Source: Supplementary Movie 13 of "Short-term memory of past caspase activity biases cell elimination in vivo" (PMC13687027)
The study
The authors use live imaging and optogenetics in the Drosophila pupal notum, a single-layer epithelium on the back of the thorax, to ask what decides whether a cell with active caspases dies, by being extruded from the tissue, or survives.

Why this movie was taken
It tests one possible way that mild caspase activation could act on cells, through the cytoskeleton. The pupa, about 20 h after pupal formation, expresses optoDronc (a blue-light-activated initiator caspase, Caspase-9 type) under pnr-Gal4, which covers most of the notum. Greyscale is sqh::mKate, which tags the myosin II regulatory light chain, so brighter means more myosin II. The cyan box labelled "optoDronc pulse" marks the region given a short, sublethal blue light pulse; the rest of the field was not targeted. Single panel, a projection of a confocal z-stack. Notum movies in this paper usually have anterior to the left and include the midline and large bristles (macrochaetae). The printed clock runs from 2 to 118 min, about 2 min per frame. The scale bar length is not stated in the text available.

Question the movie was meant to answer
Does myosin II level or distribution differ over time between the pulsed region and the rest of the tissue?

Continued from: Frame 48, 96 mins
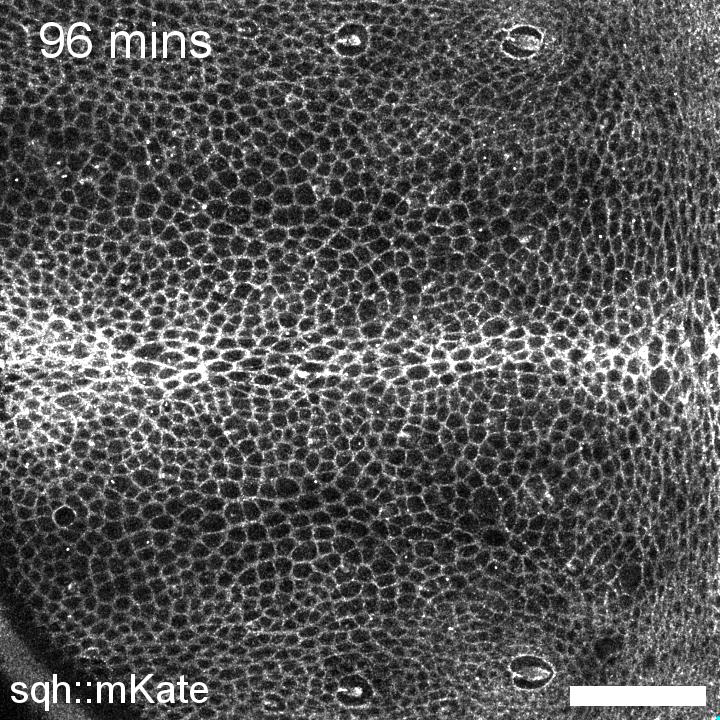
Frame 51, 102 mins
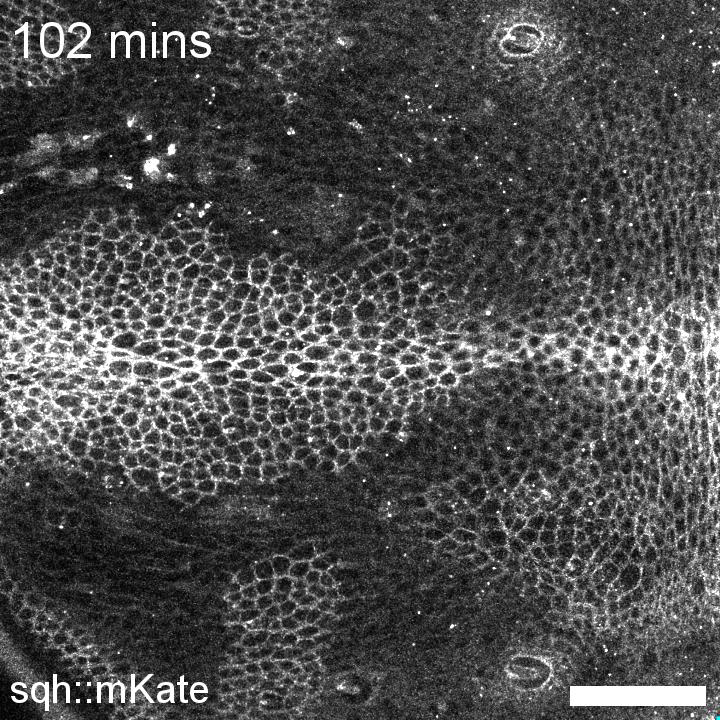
The epithelium probably remains intact while the imaged depth again slips below its junctions. At 98 min, the last fair comparison, both flanks still carry an even myosin II mesh with no patch-sized change. By 100 min the mesh is missing from much of both anterior flanks, and at 102 min the gaps reach farther back. Yet islands of ordinary cells persist within them, and a dark strip crossing the posterior visible-edge flank at 100 min is filled with cell outlines two minutes later. The 102 min gaps therefore cannot be read as caspase-driven myosin loss.

The deeper view again reveals bright clumps beside pale bodies under the anterior flank opposite the tissue edge, consistent with settled haemocytes or fat-body cells. Long anterior-posterior streaks under the other flank support developing flight muscle.

The round, myosin-rich cell near the tissue edge has lost no more than about a tenth of its area by 98 min, which argues against rapid extrusion, but then falls within a gap. Farther back, the second of the two broad cells is still wide at 98 min; its site is too blurred at 100 and 102 min to show a division.

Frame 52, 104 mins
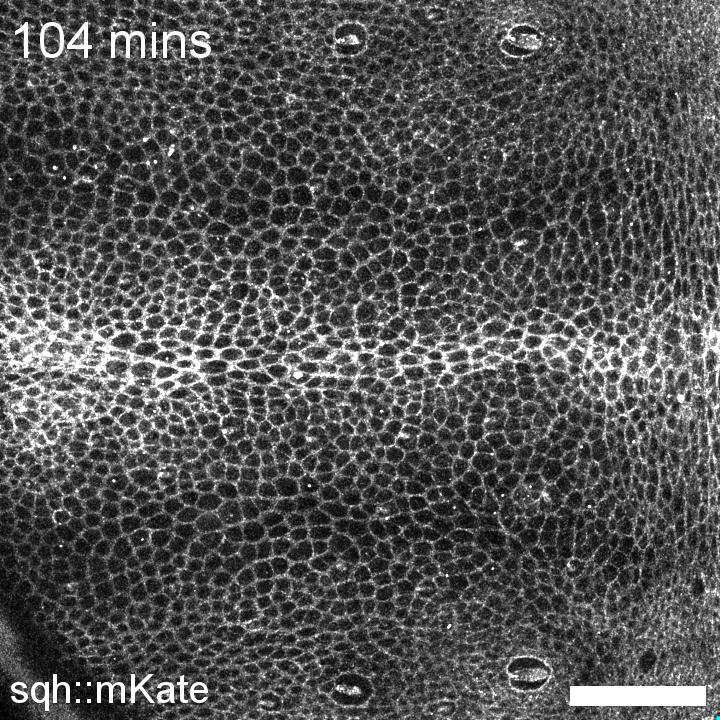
The epithelium was intact beneath the 102 min gaps: its junctional myosin II mesh again runs unbroken across both flanks, with ordinary cell shapes and no sign of recoil. Restoring that many junctions in two minutes is implausible, so the loss reflected imaging depth.

The flanks can be compared again at over 100 minutes. Each has a matching band of wider cells with modest myosin between the midline and macrochaetae, and myosin rises toward the midline. I see no patch-sized change or cluster of shrinking, ringed cells, so sublethal Dronc activation still has no contractile effect detectable by eye.

The round, myosin-rich cell near the tissue edge is visible again, but its apex has narrowed by about 40% since 98 min while its rim stays bright. The cell in the pulsed patch that rounded up early in the recording narrowed in the same way and then persisted as a small, bright apex, so leaving mitosis within a bristle lineage is the likeliest reading; extrusion would require it to keep closing. That the two look alike on pulsed and unpulsed flanks argues that caspases are not needed for it.

Farther back on that flank, smaller outlines side by side have replaced the second broad cell, with all borders in focus, so it has probably divided between 98 and 104 min.

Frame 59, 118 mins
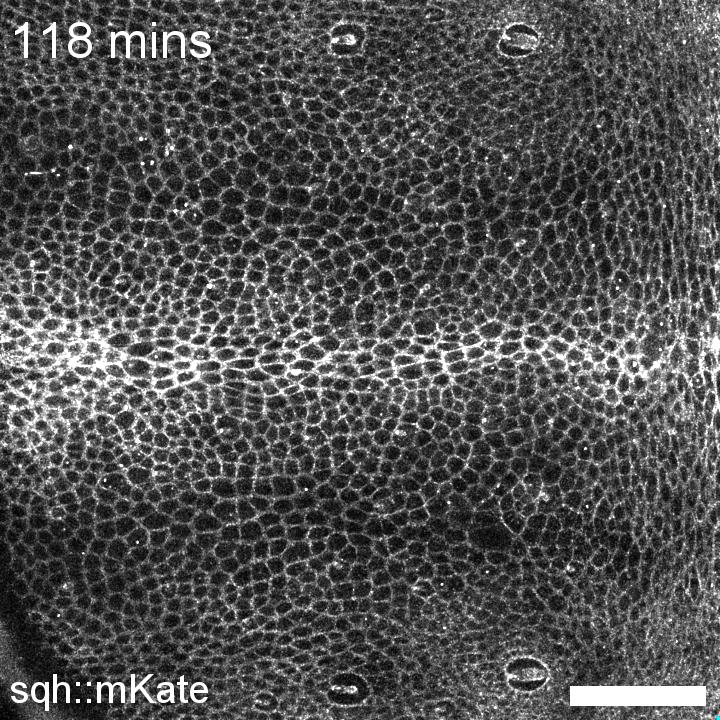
The pulsed epithelium reaches two hours without a patch-wide myosin II response. From 104 to 118 min the junctional mesh stays continuous, so this is the longest recent stretch in which both flanks can be compared. They keep matching bands of wider cells with modest myosin, the midline stays strongest, and I see no patch of brightened, dimmed or collectively constricting cells. Since the start, mean signal has fallen about 17% in the pulsed region and 22% in its mirror region. The unpulsed strip between the patch and the midline also fell only 17%, so this slight difference is not confined to pulsed cells and more likely reflects bleaching or depth. The movie gives no support to sublethal Dronc acting through a broad change in contractility.

Local remodelling continues. The small, bright cell near the tissue edge narrows a little more, then holds its size from about 110 min with a speckled apex, so it has not been extruded. On the same flank, beside the posterior macrochaeta, the broad dark cell present since the first frames swells from about 110 min and is plainly larger by 116-118 min, which could be mitotic rounding; no division is resolved. The curved, myosin-rich border next to it was already present earlier in the recording.

Along the anterior midline, cells stay stretched anterior-posteriorly, while some just beside it are narrow and perpendicular, suggesting sustained anisotropic stress. Myosin alone cannot measure force, and in other work the notum midline is under compression as tissue converges on it (PMC12992536).

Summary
The notum is an epithelial sheet whose junctional myosin II pulls on actin to set cell shape and tension. In other work here, caspase activation precedes extrusion, which starts with microtubule loss; a myosin ring closes the apex only near the end (PMC9233712). A sublethal optoDronc pulse tests whether mild caspase activity alters contractility.

From 2 to 118 min, both flanks keep a fine, modest myosin mesh, while the midline, strongest anteriorly, stays myosin-rich and holds many cells stretched along the anterior-posterior axis. All regions dim by about a fifth, probably from bleaching. Single cells on both flanks swell and are then partitioned: by 6 min, near 32 and 66 min, and between 92 and 104 min. Mitotic rounding and division explain this best. Two others, one in the patch (6-22 min) and one on the unpulsed flank (92-110 min), round up with a bright cortex, then persist as small apices, probably bristle lineages. One large myosin ring just anterior to the patch constricts and closes between about 42 and 54 min.

Junctions seem to vanish at 46 min and repeatedly from 72 to 102 min (large gaps at 86 min), but the mesh soon returns, so imaging depth slipped off an intact epithelium. The mesh is continuous from 104 to 118 min.

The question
No patch-wide difference is convincing. Mean signal in the pulsed region equals its mirror region at 2-22 min, then fades slightly less (17% against 22% by the end), a relative difference of about 7%, nearer 10% in the patch's posterior half. The unpulsed strip between patch and midline also fades only 17%, and the unpulsed tissue anterior and posterior to the patch about 20%. The difference is therefore small, gradual and not confined to pulsed cells; uneven bleaching or depth could produce it. Distribution stays the same, and the stronger midline is present from the start.

The movie answers only partly. It argues against a large contractile response, but it is one pupa, nothing in view reports Dronc activity, and depth slips make frames such as 86, 90 and 102 min unusable for comparing levels. A change in single cells would need cell-by-cell measurement.

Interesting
First, the closing ring. More than two cells wide at 40 min, it halves in area by 48 min and is shut by 54 min, leaving a rosette of neighbours. It probably extrudes one or more cells, or seals a gap they left (moderate confidence). It lies about two cell widths outside the pulsed box, so a link to the pulse is unproven. A caspase reporter, with unpulsed controls, would test this.

Second, three rounded bodies, one packed with myosin specks, lie beneath the same flank at 86 min, overlapping the anterior end of the pulse region and close to the closed ring, with myosin-rich clumps beside them. I saw no matching group opposite. They may be haemocytes clearing dead cells, or fat body. I am fairly sure they are subepithelial, but unsure of their identity; some clumps were there before the ring closed. A haemocyte marker would help.

Third, midline cells keep high myosin and anterior-posterior stretching throughout. This probably reflects anisotropic stress (moderate confidence), which could combine tension along the midline with the compression reported there (PMC12992536). Laser cuts along and across the midline, comparing recoil, would test it.

